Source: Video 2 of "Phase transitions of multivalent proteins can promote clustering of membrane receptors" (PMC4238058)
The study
The authors rebuild part of a signalling pathway without cells. The cytoplasmic tail of the human adhesion receptor Nephrin, phosphorylated on three tyrosines (p-Nephrin), is attached by a His tag to a flat, supported bilayer of DOPC lipid containing 1% nickel-chelating lipid. They add its soluble binding partners, the adaptor Nck and a fragment of the actin regulator N-WASP, and test how these proteins arrange themselves on the membrane.

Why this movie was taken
It follows the membrane-bound p-Nephrin over time with 1 µM Nck and 1 µM N-WASP present. Single panel, bilayer seen face on. Green is Alexa488 on p-Nephrin, brighter where there is more of it; Nck and N-WASP are not shown. There are no cells, and no actin is mentioned for this movie. One image every 30 s; 48 frames, so about 23.5 min if none were dropped. The delay between adding the proteins and the first frame, the p-Nephrin density, the microscope mode and the scale are not stated for this movie.

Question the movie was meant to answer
How is p-Nephrin distributed on the bilayer with both partners present, and does that distribution change with time, and if so how?

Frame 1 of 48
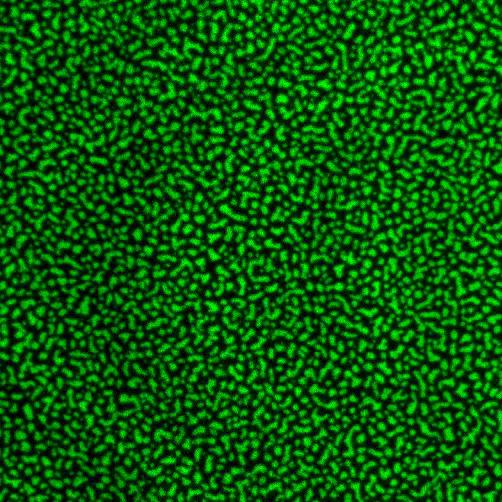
P-Nephrin is tethered to the bilayer by its His tag, so it can normally diffuse in two dimensions, and its three phosphotyrosines each offer a docking site for the SH2 domain of Nck. Nck's three SH3 domains in turn bind proline-rich motifs in N-WASP. Because every partner is multivalent, one N-WASP can bridge several Nck molecules and so several p-Nephrins, and enough such links should knit a network in the membrane plane. In podocytes this pathway drives actin assembly; here the movie asks only how the receptor arranges itself.

p-Nephrin has already separated into dense and depleted regions by this first frame, so clustering began in the unstated delay before imaging. Its Alexa488 signal is concentrated in well over a thousand small domains packed across the whole field, with dim membrane between them. Many domains are round dots, but many others are short, bent rods. Such a fine, evenly spaced pattern probably reflects phase separation that started nearly everywhere at once, by spinodal decomposition or dense nucleation; one frame cannot distinguish these. The elongated shapes suggest domains that have joined and not yet rounded up. Whether they are fluid and will coarsen, or are a gel-like network locked in place, later frames must show.

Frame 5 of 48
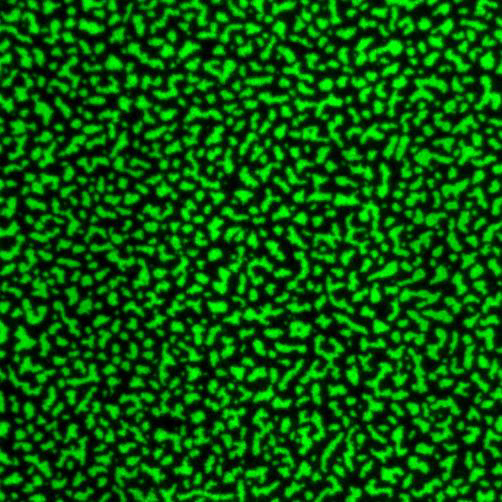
P-Nephrin domains are mobile and coarsening: over these two minutes they become fewer, larger and more widely separated. Most of the change falls in the first 30 s, after which many domains can be followed individually, so growth slows as the gaps between neighbours widen.

Coalescence contributes directly. A hooked domain fuses with a strand beside it into a branched figure, and other domains join around a small pocket of depleted membrane that stays open. Ripening, with p-Nephrin molecules leaving small domains for large ones, could add to this, but is not resolved here.

These domains join faster than they round up: one C-shaped domain keeps its form throughout. The cross-linked network therefore probably flows slowly, as a viscous or partly gel-like material. Dense regions also brighten while the membrane between them darkens, consistent with further p-Nephrin enrichment, though sharper focus could contribute.

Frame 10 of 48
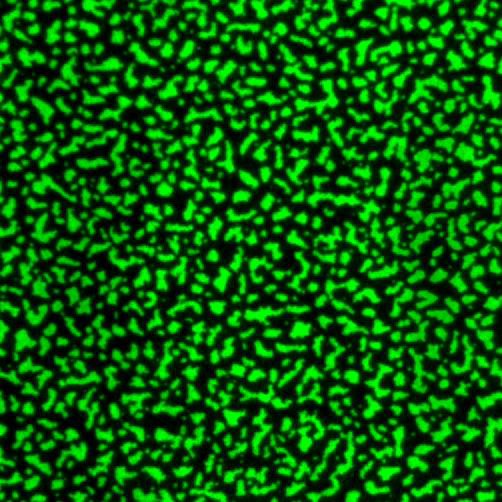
P-Nephrin domains keep coarsening by merging, but more slowly: by the last minute or so most keep their place and shape from one image to the next. Two rods lying side by side join at one end into an arch, and neighbouring domains near the centre link end to end into a chain. The gaps grow as neighbours merge, so further encounters probably become rarer.

The dense phase also relaxes after fusing. One domain that enclosed a pocket of depleted membrane fills in to a compact patch, so a pocket can close after persisting for minutes. This favours a slow, viscous fluid over a permanently locked gel: individual SH2–phosphotyrosine and SH3–proline bonds probably release and re-form, letting line tension shrink the boundary, while having many bonds per molecule slows the flow. Relaxation remains incomplete, since the C-shaped domain still holds its curve. Small dots persist between large domains, so any ripening has not yet consumed them.

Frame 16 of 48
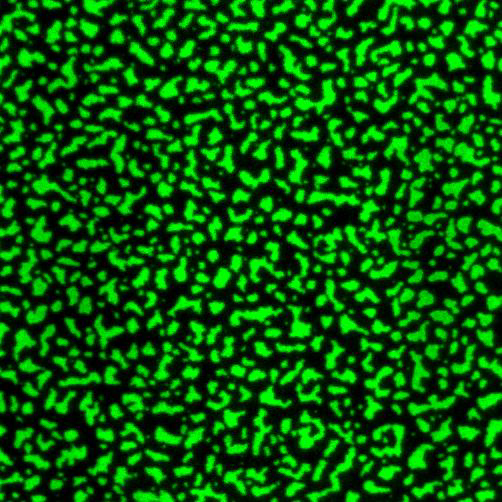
P-Nephrin domains continue to coarsen over these three minutes, and the dense phase now visibly breaks as well as joins. Two neighbours just above the centre fuse into a V within the last 30 s. Below the centre, a bar ends up attached to the top of a blocky domain. Elsewhere, thin connections fail: a branched strand parts into a small piece and a compact domain with a tail, and another strand loses an arm that becomes a separate oval.

The network bonds can therefore let go at narrow necks, which supports reversible SH2 and SH3 links over a permanent gel. Line tension is unlikely to cut these necks, because in a flat membrane it pushes concave edges outward and should thicken them. Chance fluctuations, sparse cross-links or ends stuck to the bilayer are likelier causes. A U-shaped domain near one edge fills in to a compact patch, as expected of a viscous fluid.

Fusion still outpaces breakage, but only modestly, with domain number falling by about 5%. Relaxation is slow and uneven, as many bent rods persist. Isolated small dots dim slightly while large patches keep their signal, a first hint that p-Nephrin may be leaving the dots by slow ripening.

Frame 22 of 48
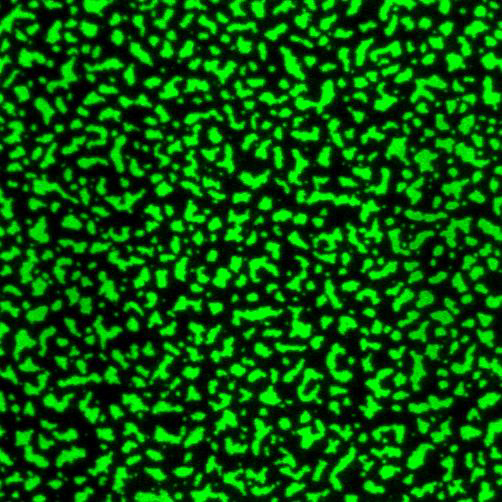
P-Nephrin domains go on rearranging slowly over these three minutes: most keep their place, while fusion, breakage and relaxation continue side by side. Below the centre, an upright domain joins the one beneath it to make a new C, and a nearby hook fuses with the domain above it. Two short bars to the right of the centre also link end to end.

Breakage partly offsets this joining. An angular, open loop near the lower edge separates into an arch and a bar. Two tailed domains lose their tails and become more compact, which fits line tension drawing a free end back into the body. A curled domain beside the broken loop, by contrast, keeps its open pocket throughout.

Fusion thus makes new bent shapes while some older ones relax, so the uneven outlines need not mean a frozen network. The dense phase probably remains a very viscous fluid held by exchanging bonds. Coarsening is now modest, with about 3% fewer domains. Small dots persist and most barely dim, so any loss of p-Nephrin from them by ripening is slow.

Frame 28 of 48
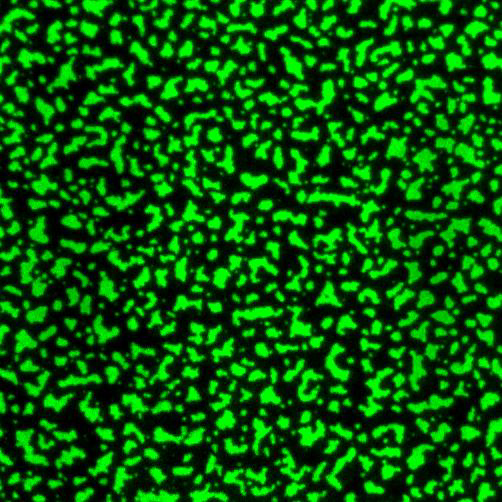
P-Nephrin domains now mostly relax in place, while fusion and breakage nearly balance: the dense phase goes on flowing, but the number of domains does not fall over these three minutes. The V just above the centre fills its notch and becomes a compact bean. To its right, the bars that had linked end to end smooth into one straighter rod, and a hooked domain to the left of centre closes into a patch. In each case line tension probably pushes concave edges outward as Nck's bonds to phosphotyrosine and N-WASP exchange.

Fusion continues near the centre: two neighbours merge into a short bar, and an H-shaped domain joins the one below it. Thin parts still fail. A long tail at the left breaks off one domain and is left beside it as separate small domains, and an arch breaks into pieces. Breakage is therefore one source of the small dots, so their persistence does not by itself argue against ripening.

Relaxation remains uneven: the large C and the looped domain beside it keep their openings. Local differences in cross-linking, or pinning to the bilayer or its support, could explain this.

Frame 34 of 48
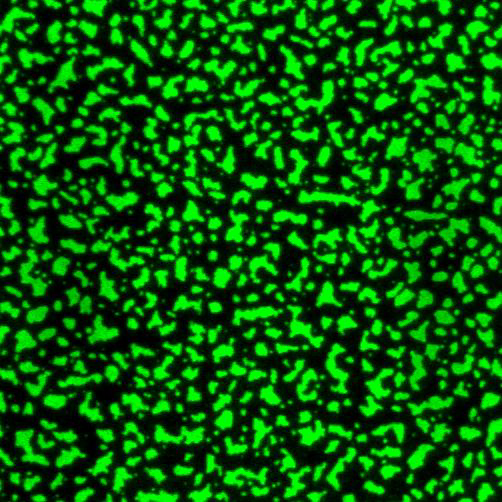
Fusion of p-Nephrin domains with near-touching neighbours is the clearest change over these three minutes, though it lowers their number only slightly. Above the centre, a hook and the bar beside it join into an open U, whose base thickens while its mouth stays open. The long rod right of the centre absorbs the round dot at its end, and the large C gains a tail by joining the domain beneath it. Small domains can therefore vanish by coalescence, so fewer dots alone would not prove ripening.

Older shapes also relax: a notched patch near the lower left becomes a smooth oval, and a strand to the left of centre draws into a compact patch. Line tension probably drives this as Nck's bonds re-form. Yet the long rod stays elongated and the loop beside the C stays open, so flow remains slow and uneven. Breakage is less evident than before. Most domains barely move, so probably only close neighbours meet.

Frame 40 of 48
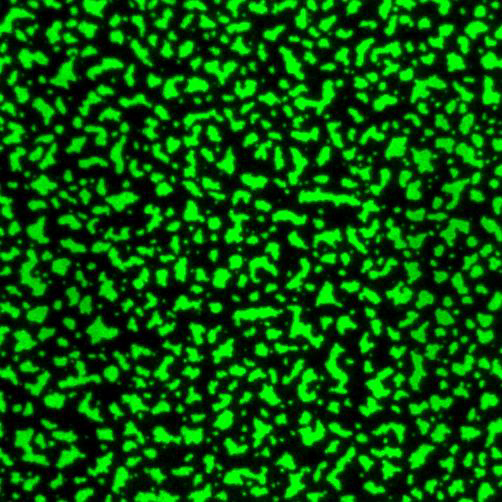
The p-Nephrin network keeps rearranging over these three minutes, but coarsening has nearly stalled because breakage is again prominent and nearly offsets fusion. A wide domain below and left of centre parts at its waist into two compact patches. A long rod near the right edge, made earlier when two bars linked, separates into a patch and a thin fragment, and an elongated domain at the lower right also splits in two. Fusion continues at the same time: right of centre, neighbours join around a small notch.

Fluctuations, uneven cross-linking or pinned ends may help these waists fail as bonds let go, since line tension alone should not cut them.

Relaxation goes on elsewhere: an arched strand at the upper left thickens, and a tall-armed domain left of centre shortens. The long central rod hardly changes. Isolated small dots lose about a tenth of their p-Nephrin signal, whereas large patches lose only about 2%. This is what slow ripening would do, as molecules leave small domains for the surrounding membrane, although the movie cannot show where they go.

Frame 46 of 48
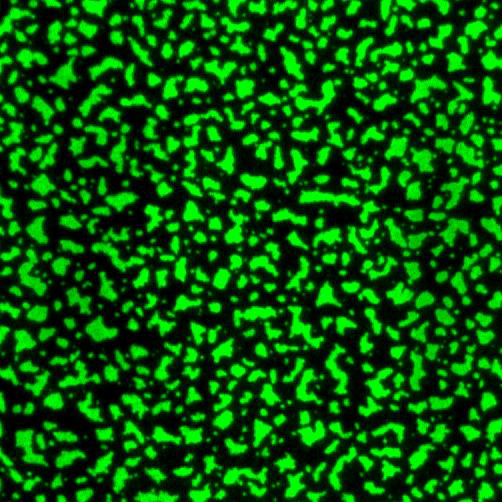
The p-Nephrin domains are still fusing and relaxing more than 20 minutes into imaging, so the earlier near-stall in coarsening was not a full arrest; their number falls by about 5% in these three minutes. Fusion is mostly between near-touching neighbours: at the upper left two pieces link into one long diagonal rod, left of centre a short bar joins the strand beside it, and below that two small domains merge into an X.

Some concave shapes also close. The notched domain above the centre fills into a compact patch within about two minutes, and the arch near the centre draws in its long arm. Line tension probably drives this while Nck's bonds exchange, so the dense phase remains a viscous fluid. Breakage is less evident than in the last interval.

Flow is uneven, however, perhaps from local cross-linking or pinning: a hooked domain to the left of the notched one keeps its arm, and the long central rod barely changes. Isolated small dots again dim by about a tenth while large patches keep their signal, so slow ripening probably adds to coalescence. Domains are thus coarser than at the start but far from a single rounded phase.

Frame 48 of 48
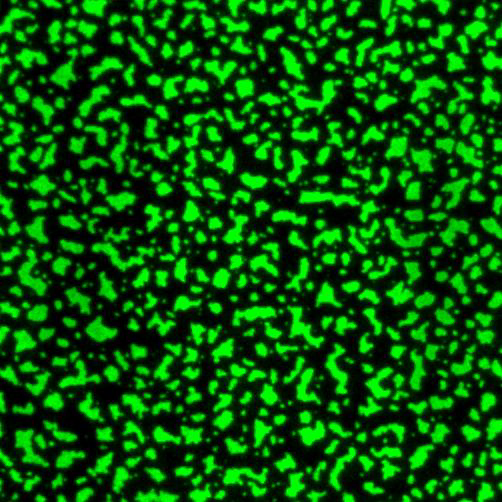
P-Nephrin domains are still fusing and relaxing in this last minute, although most hold their place and shape. To the right of the centre, a slanted strand joins the patch below it within 30 s, making a new bent domain, and near the lower left two small dots become one short bar. The recently formed X left of the centre fills its notches and becomes a slanted patch, while a domain near the centre loses one of its two upper arms. The dense phase is therefore still fluid enough to reshape, probably because Nck's bonds to phosphotyrosine and N-WASP keep exchanging.

The long central rod and the large C barely change, so relaxation remains uneven. Overall, p-Nephrin starts this movie already clustered, then coarsens quickly at first and slowly afterwards, without reaching a few round domains. Coalescence is the most visible route. Ripening probably adds to it: over the second half of the movie, isolated small dots lose about a quarter of their signal and some fade away in place, while large patches hardly change. With only p-Nephrin labelled, the bond exchange and each partner's role remain inferences here.

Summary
Phosphotyrosines on p-Nephrin bind the SH2 domain of Nck, and Nck's SH3 domains bind proline-rich motifs in N-WASP. With several sites on each protein, these links can join receptors into a two-dimensional network. At 0 min p-Nephrin is already split into about 1,400 fine dots and short rods with dim membrane between them, so assembly began before imaging. The domains coarsen fastest at the start: about a quarter of them are lost in the first 30 s, and by 4.5 min about 650 remain, larger and farther apart. The total p-Nephrin signal changes by only a few percent, so the receptors mainly redistribute; few are gained or lost.

From then to 23.5 min most domains hold their place. Near-touching neighbours fuse, some notches fill, and thin strands sometimes break. Fusion and breakage nearly balance from about 9 to 18 min, when the number stays near 600; it then falls to about 540. The dense phase thus behaves like a very viscous, perhaps partly gel-like, fluid. Its flow probably depends on bonds that release and re-form. It never reaches a few round domains.

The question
With both partners present, p-Nephrin is not uniform: it gathers into dense, irregular micrometre-scale or smaller domains (no scale is given), separated by depleted membrane. This pattern changes with time, coarsening quickly and then slowly, mainly by visible coalescence and probably also by slow ripening. The movie answers both parts clearly. Frames 1 and 10 show the distribution and early coarsening; frames 28, 40 and 48 show the slower rearrangement, including a notched domain above the centre becoming compact between 40 and 48.

The answer on mechanism is only partial. The onset is missed here, but the paper's Video 1, taken immediately after adding both partners, shows p-Nephrin still nearly even in its first two images, a minute apart, and clustered in the third. Its captioned Video 3 shows a monovalent phosphotyrosine peptide dissolving related clusters within minutes, which supports reversible links. Others also find Nephrin uniform on a bilayer until Nck and N-WASP are added, after which clusters grow and fuse over 20 min [PMC9361016]. None of these movies leaves out one partner, so what each contributes stays open.

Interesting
1. Relaxation is uneven. The rod right of the centre, a chain by 4.5 min, stays elongated to 23.5 min, while other domains become compact within minutes. Local cross-linking or pinning to the support could explain this. LAT condensates on bilayers likewise settle into near-stationary patterns [PMC13597086]. I am confident of the difference, not its cause. FRAP in rods and compact domains, repeated on cushioned bilayers, would help.

2. Small dots persist among large domains, yet not because they are stable. From frame 22 to 48, isolated dots lose about a quarter of their signal and some fade away in place, while large patches hardly change; meanwhile strands break or shrink into new dots. Slow ripening plus replenishment by breakage would explain both. I am confident that dots dim and fairly confident of replenishment; where the lost p-Nephrin goes is not shown. Photoactivating p-Nephrin in isolated dots and following its transfer would test this.

3. Strands break although line tension should thicken their necks. Weak spots, pinned ends, fluctuations, or tension as the dense phase contracts might contribute. I am fairly sure of the breaks and unsure of their cause. Imaging labelled Nck and N-WASP at necks, and varying Nck valency, would test whether sparse links precede breakage.

